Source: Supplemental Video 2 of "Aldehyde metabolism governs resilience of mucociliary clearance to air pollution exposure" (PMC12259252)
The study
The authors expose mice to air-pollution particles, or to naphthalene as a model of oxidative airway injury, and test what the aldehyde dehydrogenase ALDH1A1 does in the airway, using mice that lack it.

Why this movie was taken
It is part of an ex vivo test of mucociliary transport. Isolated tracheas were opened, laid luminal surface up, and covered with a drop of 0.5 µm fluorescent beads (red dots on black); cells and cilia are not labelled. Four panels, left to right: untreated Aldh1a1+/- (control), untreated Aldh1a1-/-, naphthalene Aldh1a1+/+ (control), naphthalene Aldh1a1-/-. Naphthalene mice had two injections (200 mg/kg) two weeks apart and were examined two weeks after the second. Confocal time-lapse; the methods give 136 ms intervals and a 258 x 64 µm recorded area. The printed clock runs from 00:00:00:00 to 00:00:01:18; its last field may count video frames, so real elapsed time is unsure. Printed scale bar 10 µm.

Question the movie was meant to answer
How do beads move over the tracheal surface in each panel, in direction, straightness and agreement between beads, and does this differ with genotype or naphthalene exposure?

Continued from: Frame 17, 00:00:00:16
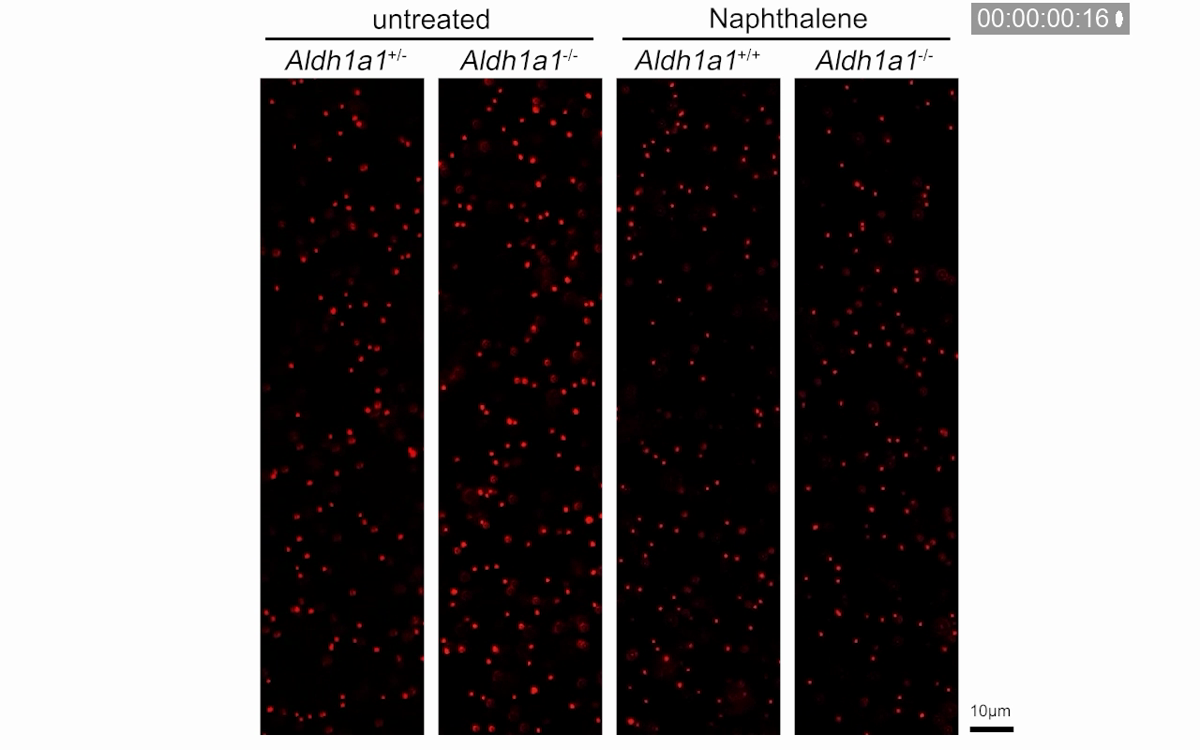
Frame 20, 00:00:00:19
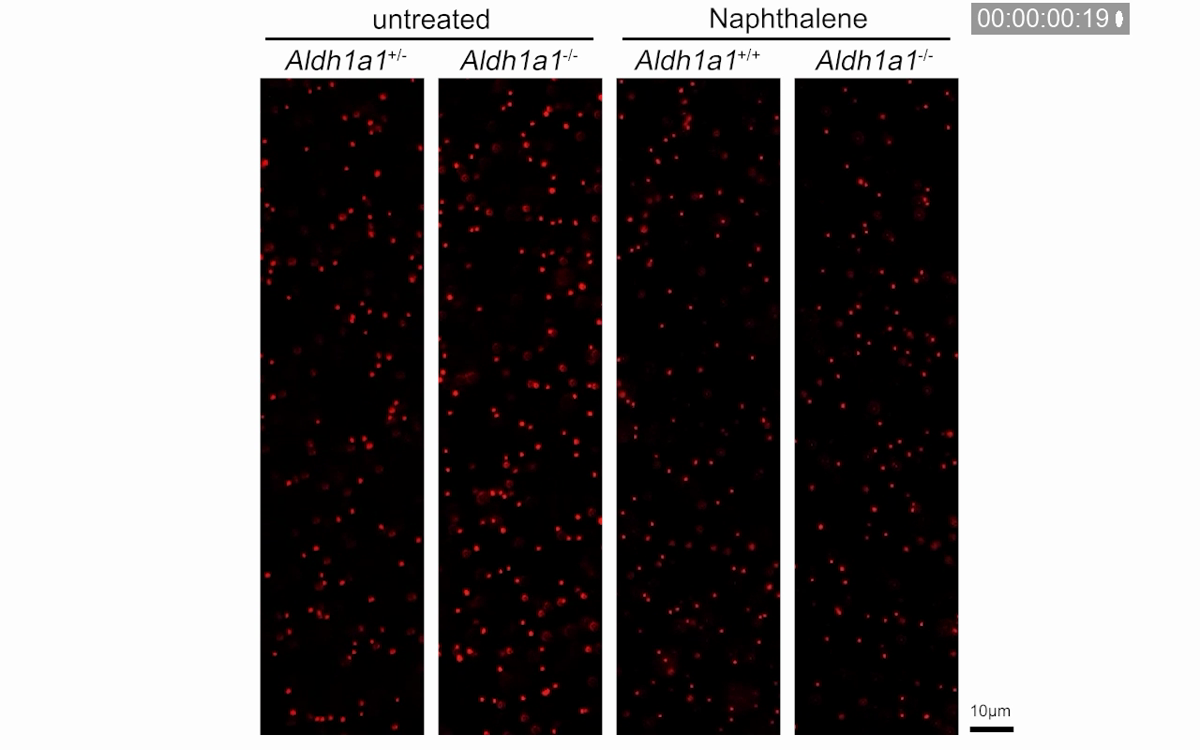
The untreated Aldh1a1+/- epithelium still drives one stream: mid-field groups advance about an eleventh to an eighth of the panel width on the same slight diagonal. The first clock count adds only about a fifth of the motion in every panel. Separate tracheas would hardly slow together, so the longer clock interval does not mean slower cilia.

In untreated Aldh1a1-/-, beads travel in parallel by about a fifteenth to an eleventh of the width, two-thirds of the heterozygote's typical step, with the lower field only slightly behind. Its usual heading and fairly even pace show that the whole surface is contributing again.

Naphthalene-exposed control beads keep to a diagonal of about a fourteenth to a tenth, so clearance persists after repair.

Most naphthalene Aldh1a1-/- beads shift slightly toward the same side, usually by less than a thirtieth, while those near the upper end stay almost in place. A uniform stage drift should carry both alike, so weak residual ciliary flow that fades toward the upper end fits better, but transport remains minimal.

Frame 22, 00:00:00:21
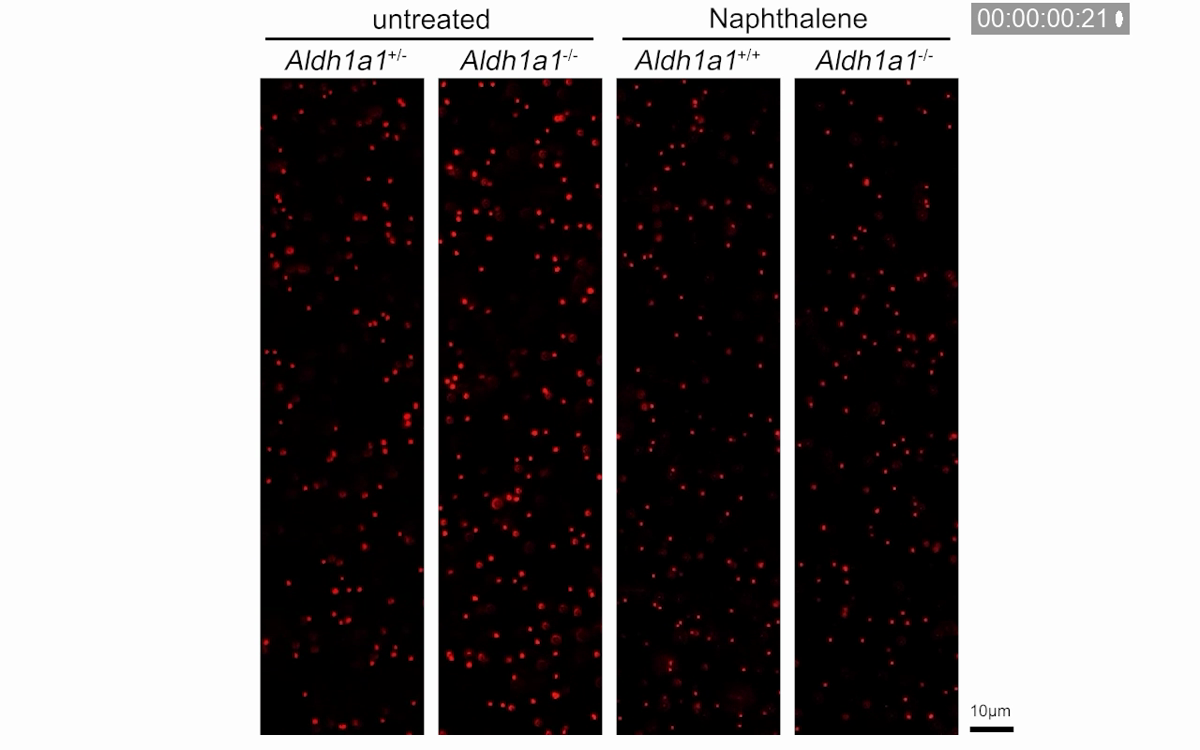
The untreated Aldh1a1+/- epithelium keeps driving one coherent stream: a mid-field cluster and groups nearer the lower end advance about a tenth to a seventh of the panel width on the established diagonal. Untreated Aldh1a1-/- tissue carries beads on a similar heading, most by about a fifteenth to a tenth, so direction survives loss of the enzyme at about seven-tenths of the heterozygote's pace.

Naphthalene-exposed control beads again share a steeper diagonal, covering about a sixteenth to a tenth, which still fits aligned drive after repair.

In naphthalene Aldh1a1-/- tissue, nearly all matched beads shift slightly toward the same side as before, mostly by less than about a twenty-fifth of the width, and least near the upper end. A few working ciliated cells, poorly coordinated cilia or flow from outside the field could produce such weak, graded drift; slow stage drift alone would be expected to move the whole field equally.

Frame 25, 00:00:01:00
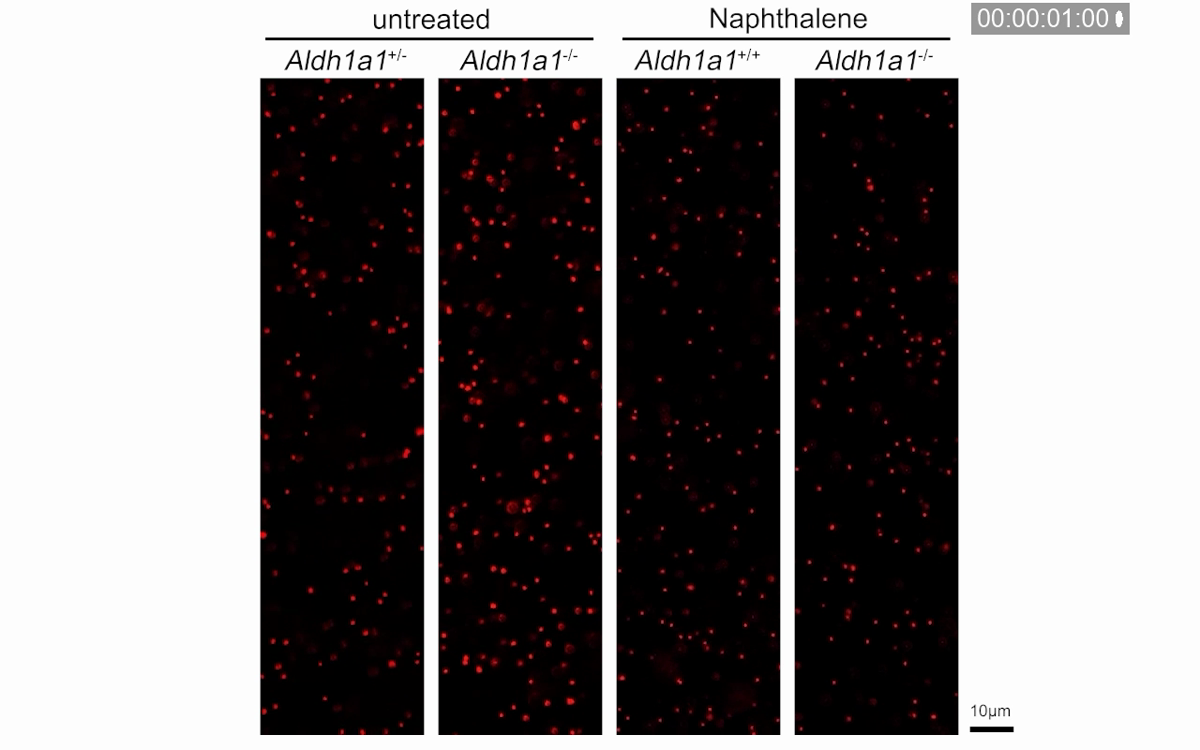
The untreated Aldh1a1+/- epithelium still drives one coherent stream: matched groups from the upper end to below mid-field advance about a seventh of the panel width, some nearer a ninth, on the established slight diagonal. In untreated Aldh1a1-/-, sharp and blurred beads from upper to lower field share nearly the same step, about a twelfth to a ninth, or three-quarters of the heterozygote's. This evenness supports effective transport without the enzyme and argues against a fixed slow region, though a modest lag remains.

Naphthalene-exposed control beads keep their steeper shared diagonal, covering about a twelfth to an eighth, as expected if repaired ciliated cells still beat in alignment.

Naphthalene Aldh1a1-/- beads all drift toward the same side. The typical bead moves about a thirtieth, a few lower ones reach a twentieth, and the upper end again lags. This is the longest step in every panel, so the larger creep reflects timing rather than strengthening drive. A weak, uneven net current fits better than diffusion alone, although the cilia remain unseen.

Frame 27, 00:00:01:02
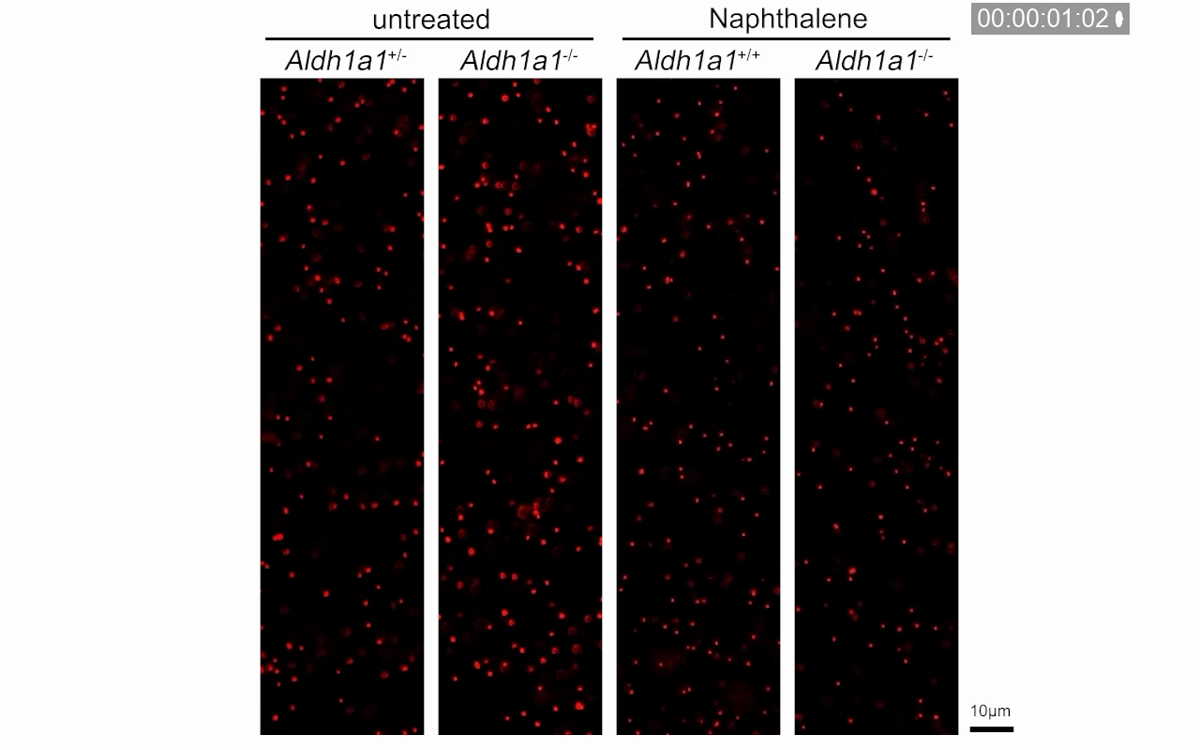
The untreated Aldh1a1+/- epithelium still drives one coherent stream. A cluster above mid-field and a near-horizontal row below it advance about a twelfth to a tenth of the panel width on the same slight diagonal, and the row largely keeps its order. Untreated Aldh1a1-/- tissue carries beads on a similar heading by about a seventeenth to a twelfth, again three-quarters of the heterozygote's typical step. A tight mid-field group changes shape as it travels, probably because its beads diffuse or ride fluid layers of slightly different speed.

Naphthalene-exposed control beads keep their shared diagonal, steepest below mid-field, at about a twentieth to a twelfth, so clearance persists.

Naphthalene Aldh1a1-/- beads keep creeping toward the same side, mostly by less than a twenty-fifth, while those near the upper end almost stay put. Any net ciliary drive here is thus weak but persistent; the difference along the field makes uniform bulk drift a poorer explanation.

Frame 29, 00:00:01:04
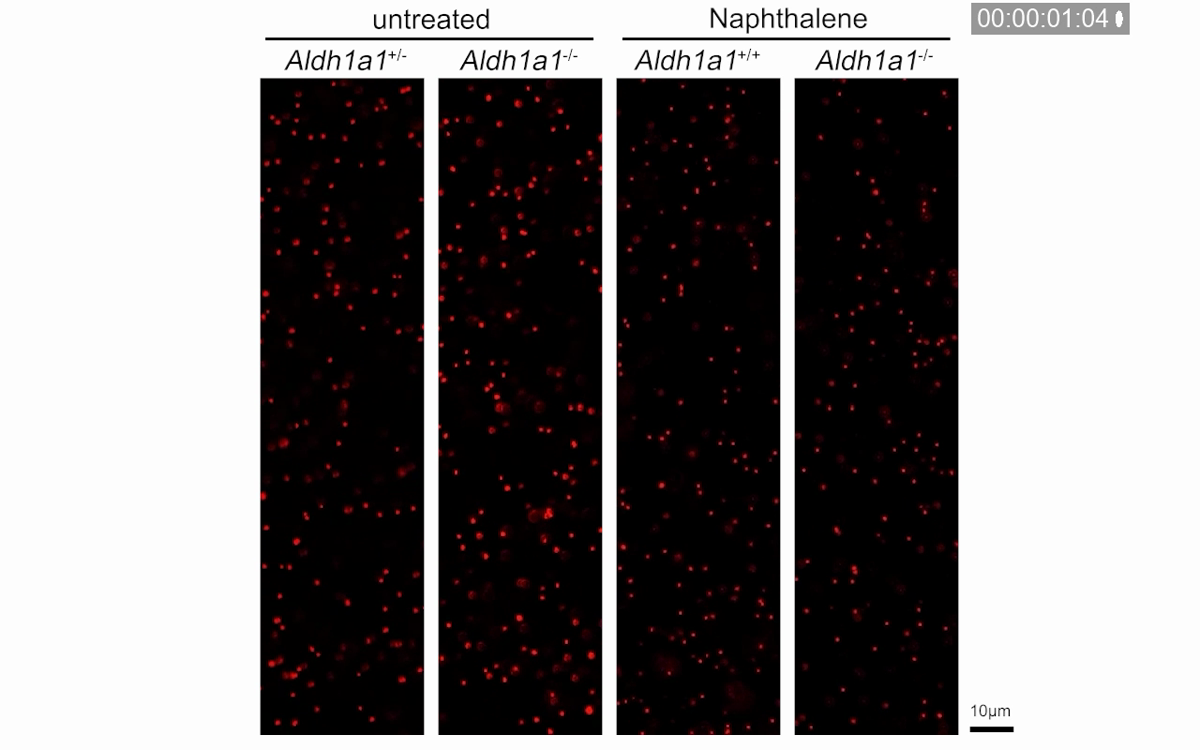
The untreated Aldh1a1+/- epithelium still drives one coherent stream: a pair and a cluster above mid-field, and a bright doublet in the lower field, advance about an eleventh to an eighth of the panel width on the same slight diagonal. Untreated Aldh1a1-/- tissue carries most mid-field groups by about an eleventh, nearly four-fifths of the heterozygote's typical step, so its transport remains directed with a modest lag.

After naphthalene, control beads near mid-field cover about a twelfth to an eighth on their steeper diagonal, and a small trio largely keeps its arrangement. The fastest of them match the untreated heterozygote, but the field as a whole covers about three-quarters of its step. Injury alone thus leaves, at most, a modest weakness at this site.

Most naphthalene Aldh1a1-/- beads shift less than a fortieth, nearly all toward the same side as before, and least in the upper field. Any residual drive stays very weak; whether cilia are absent, misaligned or sluggish remains unseen.

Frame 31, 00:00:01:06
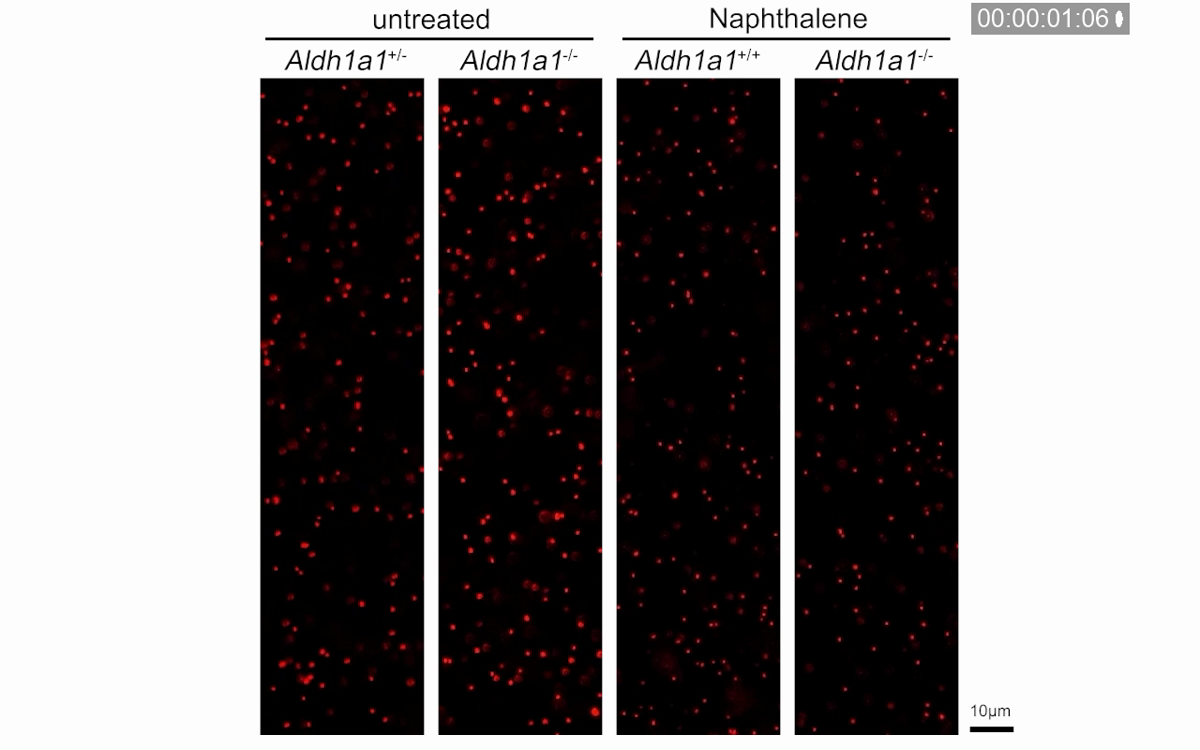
The untreated Aldh1a1+/- epithelium still drives one coherent stream, although this step is shorter: a vertical file near mid-field advances about a twelfth of the panel width and a row below it about a sixteenth, both nearly keeping their arrangement. All four panels shorten together and make most of their motion in the second clock count, so playback timing explains this better than slower cilia.

In untreated Aldh1a1-/- tissue, beads keep their shared heading but cover about a twenty-fifth to a fifteenth, typically three-quarters of the heterozygote's step. Some neighbours differ nearly twofold, which favours flow layers or bead height as part of the lag.

Naphthalene-exposed control beads advance typically about a twentieth, and the faster ones a fifteenth, on their steeper diagonal in close-knit groups. That is also about three-quarters of the heterozygote's step, supporting aligned, largely recovered transport at this site.

Most naphthalene Aldh1a1-/- beads creep less than a fortieth, four in five toward the same side. Their weak net drift persists without strengthening.

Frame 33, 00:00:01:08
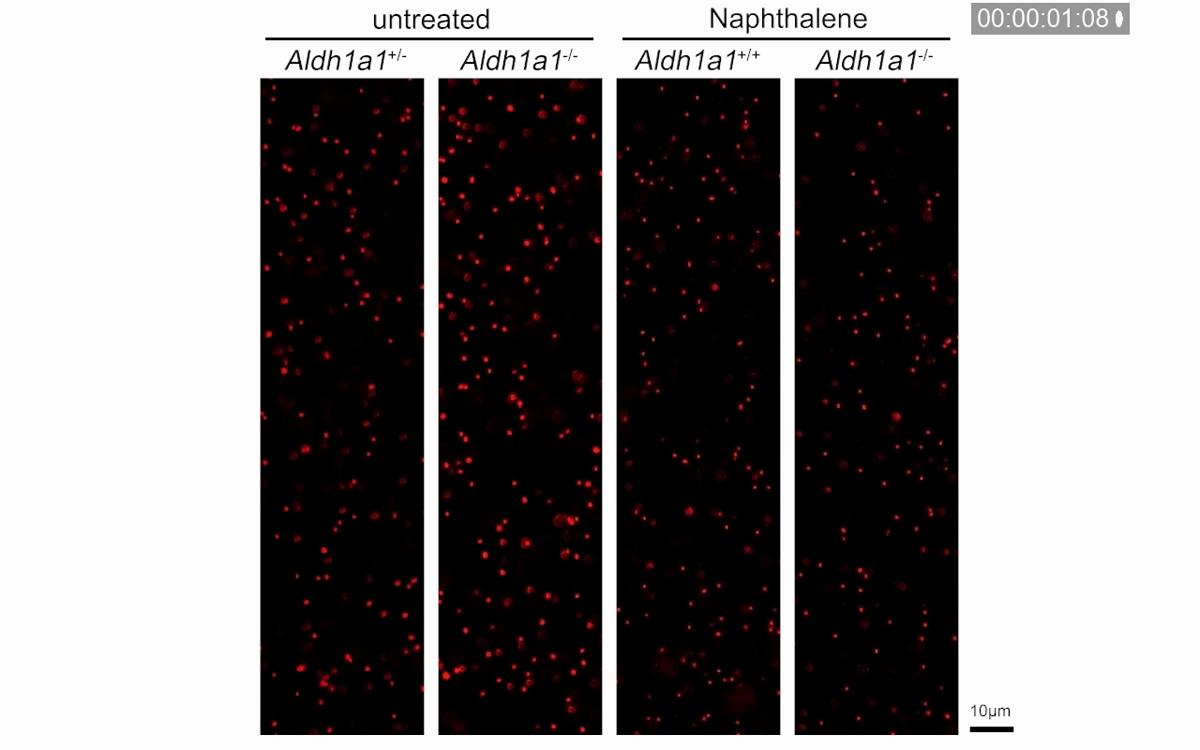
The untreated Aldh1a1+/- epithelium still drives one coherent stream, and its step lengthens again: the file near mid-field advances about an eleventh of the panel width, and the row below it and a lower doublet about an eighth. The file outran the row last time and now lags it, so neither group sits in a permanently faster current.

Untreated Aldh1a1-/- tissue carries a mid-field trio, a blurred cluster and lower beads in parallel by about a twelfth to a tenth. Its typical step is about three-quarters of the heterozygote's and nearly even along the field, supporting effective if slightly slower transport without the enzyme. Naphthalene-exposed control beads cover about a thirteenth, and the faster ones near a tenth, on their steeper diagonal, consistent with aligned drive after repair.

All three moving panels recover together, which supports playback timing as the cause of the previous short step. Naphthalene Aldh1a1-/- beads shift by less than about a thirtieth, nearly all toward the same side, so any ciliary drive there remains weak.

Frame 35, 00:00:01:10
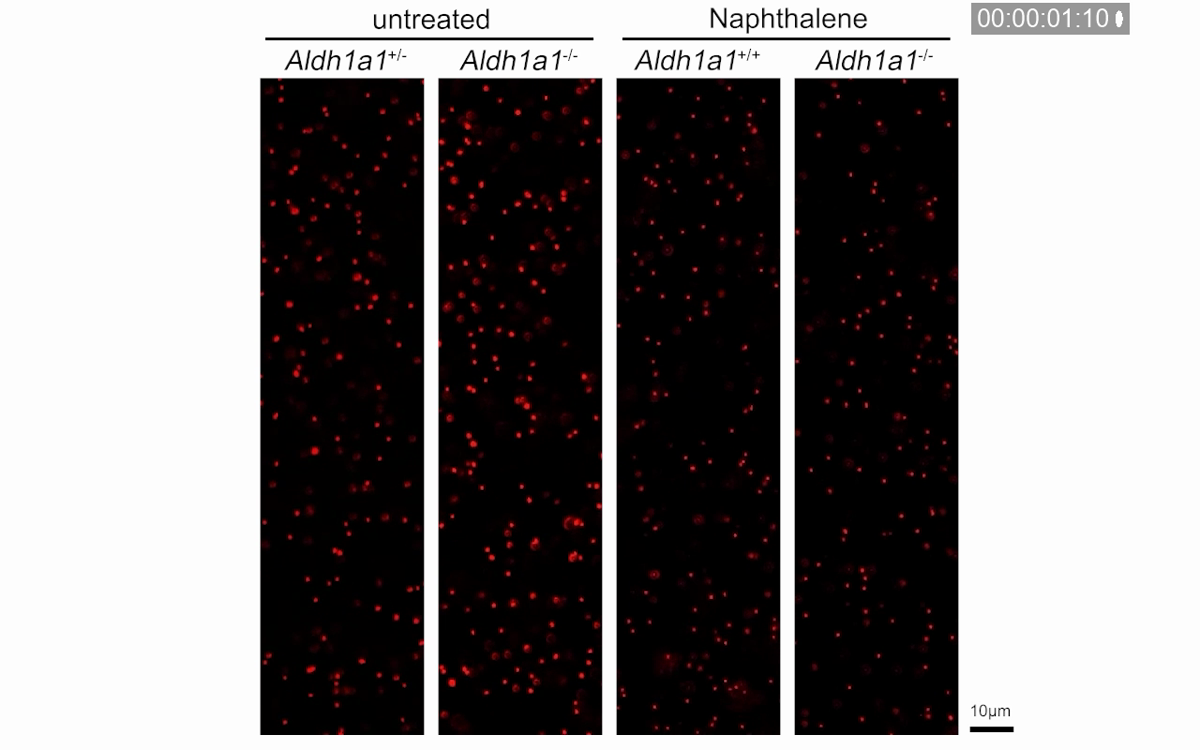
The untreated Aldh1a1+/- epithelium keeps its coherent stream, but this step is short again: a bright bead and its neighbours near mid-field advance about a sixteenth of the panel width, and a lower cluster somewhat more, on the same slight diagonal. Most of this motion falls in the first clock count and all four panels shorten together, so ciliary drive need not have changed.

Untreated Aldh1a1-/- tissue carries its blurred cluster and mid-field group in parallel by only about a twentieth, with single beads nearer a fifteenth. Its typical step is still three-quarters of the heterozygote's, so the lag is steady and direction holds; modestly slower local flow or bead height could explain it. Naphthalene-exposed control beads cover about a thirtieth to a fifteenth on their steeper diagonal, so organised clearance persists after repair.

Most naphthalene Aldh1a1-/- beads shift by less than about a fortieth, mostly toward the same side as before, and those near the upper end stay put. Net transport here remains minimal, with mucus trapping and faulty cilia still indistinguishable.

